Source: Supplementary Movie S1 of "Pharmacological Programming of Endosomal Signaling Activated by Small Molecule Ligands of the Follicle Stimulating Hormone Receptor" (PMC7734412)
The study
The authors compare the hormone FSH with low molecular weight FSHR compounds (B3, T1 and T2) in HEK 293 cells, and ask how each affects receptor trafficking, recycling and cAMP signaling.

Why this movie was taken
It belongs to a set of five (S1–S5) filming receptor delivery to the plasma membrane under DMSO vehicle, FSH (10 nM), B3, T1 or T2 (10 µM). From the order of listing, this one is probably the DMSO vehicle control, but the file has no treatment label, so this is unsure. Living HEK 293 cells express human FSHR tagged at its N-terminus with SEP, a pH-sensitive GFP variant that is bright at neutral pH outside the cell and dim in acidic vesicles. Single grayscale panel, TIRF microscopy, which shows only the part of the cell close to the coverslip. Cells were filmed at 37°C about 5 min after treatment, for 1 min at 10 frames per second; a clock is printed top left. The file has 600 frames. No scale bar.

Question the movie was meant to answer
In this condition, do receptor insertion (exocytic) events occur at the plasma membrane, how often, and how do they look?

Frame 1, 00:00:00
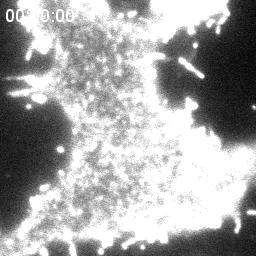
These HEK 293 cells carry SEP-tagged FSHR, a Gs-coupled hormone receptor, on their surface. The tag sits at the receptor's extracellular N-terminus, so it faces neutral medium at the plasma membrane and shines, but faces the acidic lumen inside many endosomes and secretory carriers and dims. In other work, activated FSHR is internalized largely into small, very early endosomes and much of it recycles. When a carrier fuses, its receptors should abruptly brighten as a spot at the adherent membrane, then spread by diffusion or linger as a cluster. The experiment asks how often this happens, probably here in vehicle alone, where fusion would reflect constitutive delivery and basal recycling.

At the start, the cells already hold a large surface pool of FSHR: the adherent membrane glows throughout, and receptor also fills thin protrusions, probably filopodia or retraction fibres, at the cell edges. The receptor looks mottled in the thinner-signal central region, which could reflect clusters, clathrin-coated pits, or uneven closeness to the glass. One frame cannot tell a fresh insertion from a stable cluster. The signal saturates over the broad lobe and many margins, so insertions there could be hidden; the mottled central membrane is the best place to look.

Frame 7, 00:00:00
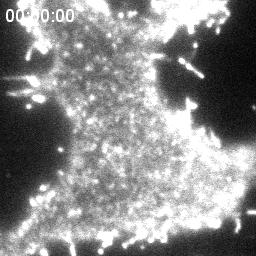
Surface FSHR is losing fluorescence, most likely without leaving the membrane: in under a second of clock time the signal drops across the adherent membrane, while the cells keep their outlines and protrusions. Endocytosis of FSHR takes minutes, and even small isolated dots beyond the cell edge dim, so rapid photobleaching or light-induced dark states of SEP are the likely cause. This also partly lifts the saturation over the broad lobe, so its mottled receptor distribution can now be read.

Several receptor spots in the upper central membrane stay in place, which favours stable clusters or clathrin-coated structures over fresh insertions. In mid-cell, a short row of receptor signal becomes a distinct streak, then breaks into separate spots. That could be a tubular carrier close to the membrane or neighbouring clusters shifting. No spot clearly flashes and spreads, so I would not count an insertion yet. Bleaching the surface pool should make later arrivals from unbleached carriers easier to see.

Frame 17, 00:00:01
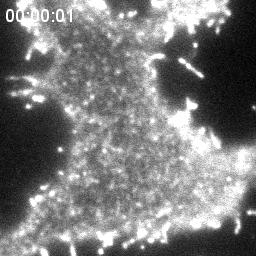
Surface FSHR keeps losing fluorescence over about a second without the cell retracting. The broad lobe has dropped well out of saturation while the isolated protrusion beside the cell keeps its shape, which still fits photobleaching better than receptor uptake.

Some receptor clusters in the upper central membrane hold their positions, while others fade into the mottle. Fading could be bleaching, a cluster dispersing, or membrane lifting from the glass. The mid-cell streak thins and regains definition in the same place, so a lasting structure, such as a row of clusters, a membrane fold or an anchored tubule, now seems likelier than a carrier passing through or the earlier break-up into spots.

The plasma membrane is also moving: at the upper right-hand margin, a protrusion's base becomes a curved, receptor-rich hook, probably from actin-driven remodelling or changing contact with the glass. Receptor spots flicker, but none clearly flashes and spreads, so I still count no insertion.

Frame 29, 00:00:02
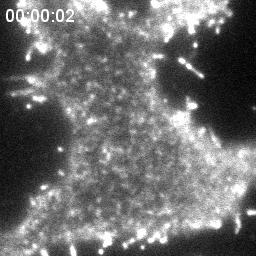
FSHR gives no convincing delivery in this interval. On the left side of the cell's narrow waist, a receptor spot dips briefly near 1.6 s, recovers within a few tenths of a second and then holds its signal while the surrounding surface pool keeps dimming. It was already compact and equally strong before the dip, so it behaves as a standing receptor cluster that lost and regained contact or focus. A carrier fusing there should have raised the signal above its earlier level and released a halo, and neither is seen.

The mid-cell structure bends, breaks up and ends as a small curved group, and an elongated patch near the lower margin thins into a wavy line. This mobility fits flexible membrane folds or tubules better than a fixed row of clusters. The hook at the upper right margin loses and regains its link to the cell edge, so fluctuating contact with the glass now seems likelier than sustained actin remodelling.

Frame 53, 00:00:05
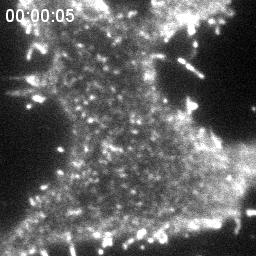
FSHR now stands out as many discrete clusters over the dim central membrane, but this is probably not a burst of delivery. The puncta sharpen together across the cell within about 0.2 s near 4.5 s, and small receptor-bearing dots beyond the cell edge sharpen too, which points to improved focus on the adherent membrane. Meanwhile the diffuse surface pool keeps fading, probably through bleaching. The clusters could be clathrin-coated pits or other receptor-rich domains.

The receptor spot at the left of the waist persists in place without spreading, which supports a stable cluster. In the broad lobe, a spot near the right margin strengthens over about a second, but it was already faintly present and shows no halo, so I would not count it as an insertion either.

The mid-cell receptor group lengthens into a short streak again, consistent with a flexible fold or tubule. Most protrusions keep their positions, so the cell remains well attached.

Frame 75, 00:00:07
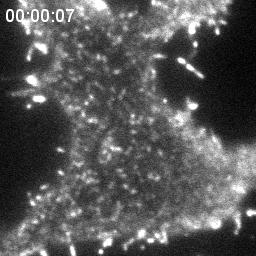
FSHR in the thinner-signal central membrane keeps flickering without a convincing delivery. Beside the broad lobe, one receptor spot brightens, fades within about a second and then returns in the same place. A single fusion would not repeat like that, so a persistent cluster shifting relative to the glass is likelier, although a docked carrier or repeated visits to one site cannot be excluded. The spot that had strengthened near the lobe's right margin fades again without a halo, which supports not counting it.

The mid-cell receptor group opens into a loop beside its short streak, and a curved receptor line appears nearer the lower margin. Both fit flexible folds or tubules, with lateral movement of receptor clusters as an alternative. Along the lower edge, a long receptor-rich patch shrinks to a compact spot within about two seconds. That is more than the surrounding diffuse pool dims, so the membrane there probably lifts or rearranges as well as bleaching. Still no definite insertion.

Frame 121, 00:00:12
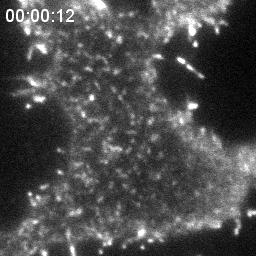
FSHR again shows no clear delivery. In the upper waist, a receptor spot becomes compact and much brighter than its neighbours by the end, while the diffuse surface pool keeps dimming. This is a recovery rather than an arrival: the same spot was nearly as strong at 9 s, weakened at 10–11 s and came back in place at 12 s, with no spreading halo. A persistent cluster moving relative to the glass, or regaining receptor by lateral capture, explains this better than one fusion, although repeated opening of a docked carrier cannot be excluded.

In the broad lobe, the receptor-rich patch at the right margin shrinks over about four seconds and merges into the surrounding membrane, and a round accumulation on the lower margin flattens sooner. These losses exceed the general fading, so membrane folds probably relax or lose contact with the glass; local endocytosis cannot be excluded. The mid-cell loop opens and largely disappears while its streak remains, supporting a flexible fold or tubule. Most protrusions stay anchored.

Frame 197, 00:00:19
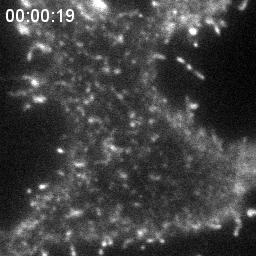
FSHR still shows no clear insertion. The upper-waist receptor spot never disappears: it weakens a little at 15–17 s, strengthens again in place near 18 s, then dims by 19 s. One fusion would not do this, so a persistent cluster shifting relative to the glass is likelier, though repeated fusion at one site remains possible.

A better candidate lies just below the mid-cell group, where receptor signal condenses into a brighter spot over about half a second, peaks near 17 s, then settles at roughly two thirds of its peak contrast and holds there to 19 s. A carrier fusing and keeping most of its receptors clustered could do this, but faint signal was already there and no outward halo is resolved, so a cluster settling nearer the glass is at least as likely.

At the cell's left margin, one receptor spot brightens within about a second and persists unevenly, while its neighbour fades. Membrane tips changing contact with the glass probably explain this better than delivery. The mid-cell streak shortens while a curved tail forms, again fitting a flexible fold or tubule.

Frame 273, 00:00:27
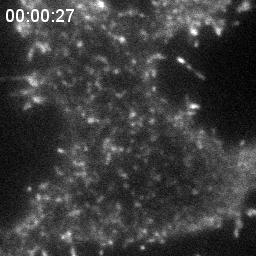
FSHR gives a brief delivery candidate here, while most other change looks like existing receptor-rich membrane rearranging. On the left margin of the waist, a receptor spot appears within about 0.1 s at 23 s, stays bright for half a second and is gone. A carrier fusing and quickly losing its receptors could do this, since puffs of the related LH receptor average about 1.5 s (PMC5732320). However, a weaker spot flickered beside it just before and no halo is resolved, so membrane briefly touching the glass remains possible.

A receptor spot at the left edge, beside a persistent one, builds from about 22 s, peaks at 24 s and is gone by 25 s. Its slow rise and edge position favour a membrane tip touching the glass. In the upper waist, neighbouring receptor spots link into a curved line within about a second, which stays in place for several seconds and fades by 27 s. This fits a flexible fold or tubule, as does the mid-cell group, which alternates between a streak and a branched form.

At the upper left margin, compact receptor spots become diffuse while a thin protrusion becomes visible outward, probably because it extends or settles onto the glass. In the isolated protrusion, the beads farther from the waist fade while the nearest stays bright, suggesting local contact changes beyond uniform bleaching.

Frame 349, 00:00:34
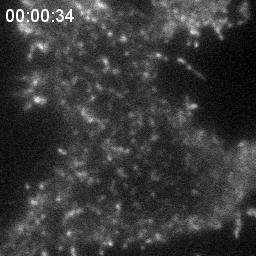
FSHR still gives no clear insertion; the main change is again existing receptor-rich membrane changing shape. At the left of the waist, beside the standing receptor cluster, signal gains haze and a neighbour by 28–29 s, peaks near 32 s, then becomes an uneven diagonal line by 33–34 s. Fusion followed by spreading should give a widening, fading halo, whereas this signal stays linear, so a fold or tubule settling against the glass is likelier, though a tubular carrier fusing there is possible.

At the left edge of the lower cell, two receptor spots flare together at 28 s and the lower one fades within about a second. Their joint flare suggests membrane tips briefly nearing the glass rather than two simultaneous fusions.

The thin protrusion at the upper left margin is almost lost by 34 s, so its earlier appearance probably reflected transient contact rather than sustained growth. At the upper right, another protrusion extends slightly or settles onto the glass.

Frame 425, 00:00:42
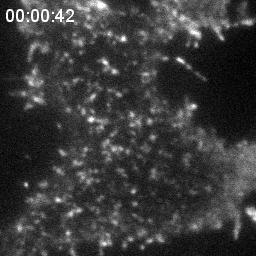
FSHR stands out as many discrete clusters again by 39 s, but this is probably not a wave of delivery. The puncta sharpen together across the central membrane and in the protrusions, within about half a second, and stay sharp through 42 s, as they did near 5 s. Improved focus fits better than many carriers fusing at once, since the whole view also shifts very slightly sideways then, and it makes single-spot gains around 39 s hard to interpret.

Once the clusters are sharp, one brief candidate appears near the left side of the upper waist: a receptor spot comes up within about 0.2 s at 40 s where the membrane was dim, and is mostly gone half a second later. A fast fusion could do this, but the signal is slightly drawn out, without a clear round halo, so the tip of a tubule or fold is also possible.

At the left of the waist, the diagonal receptor line weakens at 36 s, then breaks into spots, one of which is compact and strong at 39–41 s. It was already present at 37 s and shows no halo, so a fold or tubule breaking into clusters remains likelier than fusion. The paired upper-waist clusters persist, supporting a stable structure.

The upper cell's right-hand protrusion becomes visible farther outward from about 36–38 s and is prominent by 42 s, either extending or settling onto the glass. Beside the broad lobe, a neighbouring receptor-rich tip strengthens abruptly near 39 s, probably through the same refocusing. Still no definite insertion.

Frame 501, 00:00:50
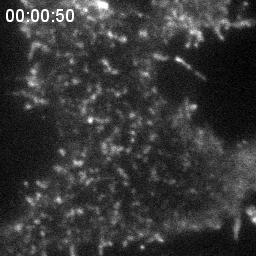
FSHR gives its strongest delivery candidate so far in the upper central membrane at 44 s. Beside an existing cluster, a receptor spot appears within about 0.1 s where there was no spot before, peaks within 0.2 s and is gone in about 0.7 s. As it fades, signal widens toward the neighbouring cluster, which swells briefly and then returns to normal. A carrier that fused and released its receptors sideways, some passing through the neighbour, would do this. The spread is one-sided, so a small tubule or vesicle sliding into the cluster remains possible, and I count it as a likely rather than certain insertion.

Another spot in the upper central membrane is compact and bright at 48 s and weak again by 50 s, but weaker signal already lay there and no halo is resolved, so brief approach to the glass is at least as likely as fusion.

Elsewhere, existing clusters again link into lines. At the left of the waist, separate receptor spots join into a curved line by 50 s, roughly where the earlier diagonal line broke up. The paired upper-waist clusters dim near 44 s, then recover with a bridge between them. Reversible joining in place favours flexible folds or tubules, although crowded clusters moving laterally could look similar. Just below the new line, one compact spot with a short tail stays strong throughout, so it behaves as a stable receptor-rich structure.

At the left margin, a compact patch thins into a line, while the waistward stub of the isolated protrusion lengthens, probably through changing membrane contact.

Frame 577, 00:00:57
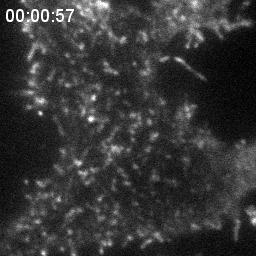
FSHR is inserted into the plasma membrane here, in the clearest delivery of the movie. In the upper right-hand cell, at the field edge, a very bright receptor spot appears within about 0.2 s near 55.5 s on membrane that was diffuse and spotless just before. It stays compact for about 0.8 s, then from 56.3 s its signal spreads outward as a halo that reaches about three times the spot's radius by 57 s, while the centre begins to fade. A sudden point source followed by outward spread is what a fused carrier should give: its lumen meets neutral medium, SEP brightens, and the receptors then diffuse into the surrounding membrane. The compact pause suggests that receptors were held briefly at the site, perhaps behind a narrow fusion pore, but clipping of the brightest signal hides the exact course. In other work, surface-receptor fusions rise in under 0.3 s and decay over about 2 s (PMC4217495).

Other gains fit insertion less well. At the left margin, an isolated spot builds over about five seconds, too gradual for a single fusion, so a membrane tip probably settles onto the glass. At the left of the waist, the curved line breaks into spots again and one bead is compact and strong from 55 s. It was already visible at 51 s, so this supports reversible folds, tubules or clusters. The stable spot below it persists while its tail fades. A thin line also emerges along the waist's left edge, probably a membrane fold or fibre gaining contact.

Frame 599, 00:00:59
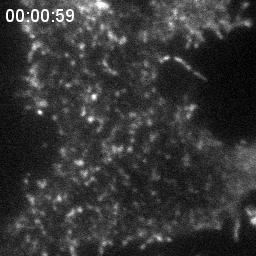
FSHR from the insertion in the upper right-hand cell now disperses into the membrane. The spot's centre fades faster than its surroundings, so that by 58.8 s the halo is brighter than the point where it began, and by 59.7 s little stands out above the surface pool. Loss of contact with the glass would dim centre and halo together, so outward diffusion of freshly delivered receptor is the best explanation, with some bleaching added. From first appearance to dispersal the event lasts about four seconds.

Elsewhere, existing receptor-rich membrane comes and goes. At the left margin, the isolated spot dims by about half and then recovers in place, which supports a membrane tip touching the glass. The thin line along the waist's left edge fades, returns for under a second, and leaves only faint dots, so it was not settling into lasting contact. The bead at the left of the waist blurs and becomes compact again, while the stable spot below it dims, recovers and regains its tail.

Over the minute, FSHR insertion therefore does occur but is rare: one clear event, one likely event at 44 s, and a few briefer or weaker candidates. Low basal delivery in vehicle would fit, but the treatment is unconfirmed, and brief fusions or ones hidden by the bright, mottled surface pool could be missed.

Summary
FSHR works at the cell surface, and the SEP tag shines where the receptor's outer end meets neutral medium. In HEK 293 cells, a fused carrier should therefore appear as a sudden spot whose receptors spread or stay clustered. At 0 s the cells already held a large surface pool. The central pool lost about 40% of its signal by 2 s and faded more slowly to about a quarter by 59 s, while the cells stayed spread. Such speed fits photobleaching or SEP dark states better than endocytosis.

As the diffuse pool dimmed, persistent receptor clusters and short lines stood out. Lines repeatedly broke into beads and rejoined, probably as membrane folds, tubules or crowded clusters. Puncta sharpened together near 5 s and again at 39 s, staying sharp to the end, which suggests better focus rather than a wave of delivery. Protrusions gained and lost signal, as the membrane extended or changed its contact with the glass. One receptor insertion stood out clearly at 55.5 s, and another is likely at 44 s.

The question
Yes, FSHR insertion occurs, but rarely. The clear event, in the upper right-hand cell, appeared within about 0.2 s, stayed compact for about 0.8 s, then spread as a halo that outlasted its centre and dispersed by 59.7 s. The likely event, in the upper central membrane at 44 s, arose in about 0.1 s at a spotless site and was gone in about 0.7 s, spreading only toward a neighbouring cluster. Brief flashes at 23 and 40 s and weaker changes near 17, 24 and 48 s remain ambiguous. The waist spots strong at 2 and 12 s are standing clusters. That makes one clear and one likely insertion in the minute across the visible membrane, too few for a reliable rate. Three of the four companion movies show more abrupt, isolated flashes, so low basal delivery in vehicle would fit, but the treatment is unconfirmed. Early saturation, shifting contact and a bright mottled pool could hide events, despite ten distinct frames per second.

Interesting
First, the clear insertion held its receptors at the site for about 0.8 s before they spread. A narrow fusion pore or brief clustering could cause this, with moderate confidence, because the brightest signal is clipped. A pH-insensitive second tag on FSHR and brief acid pulses would show when the pore opened and whether it reclosed.

Second, one receptor spot at the left of the waist is present from the first seconds to 59 s, although the diffuse pool dims around it. It could be a long-lived clathrin structure or adhesion-linked domain that retains or exchanges FSHR. I am confident it persists, but unsure of its identity. Two-colour TIRF with clathrin or paxillin, plus FRAP, would test this.

Third, receptor lines bead and rejoin, as in the upper waist at 42 and 59 s. Flexible folds or surface-connected tubules are plausible, with moderate confidence. A membrane dye, super-resolution imaging and a brief acidic wash, which should quench only exposed SEP, would help separate these from closed tubules.

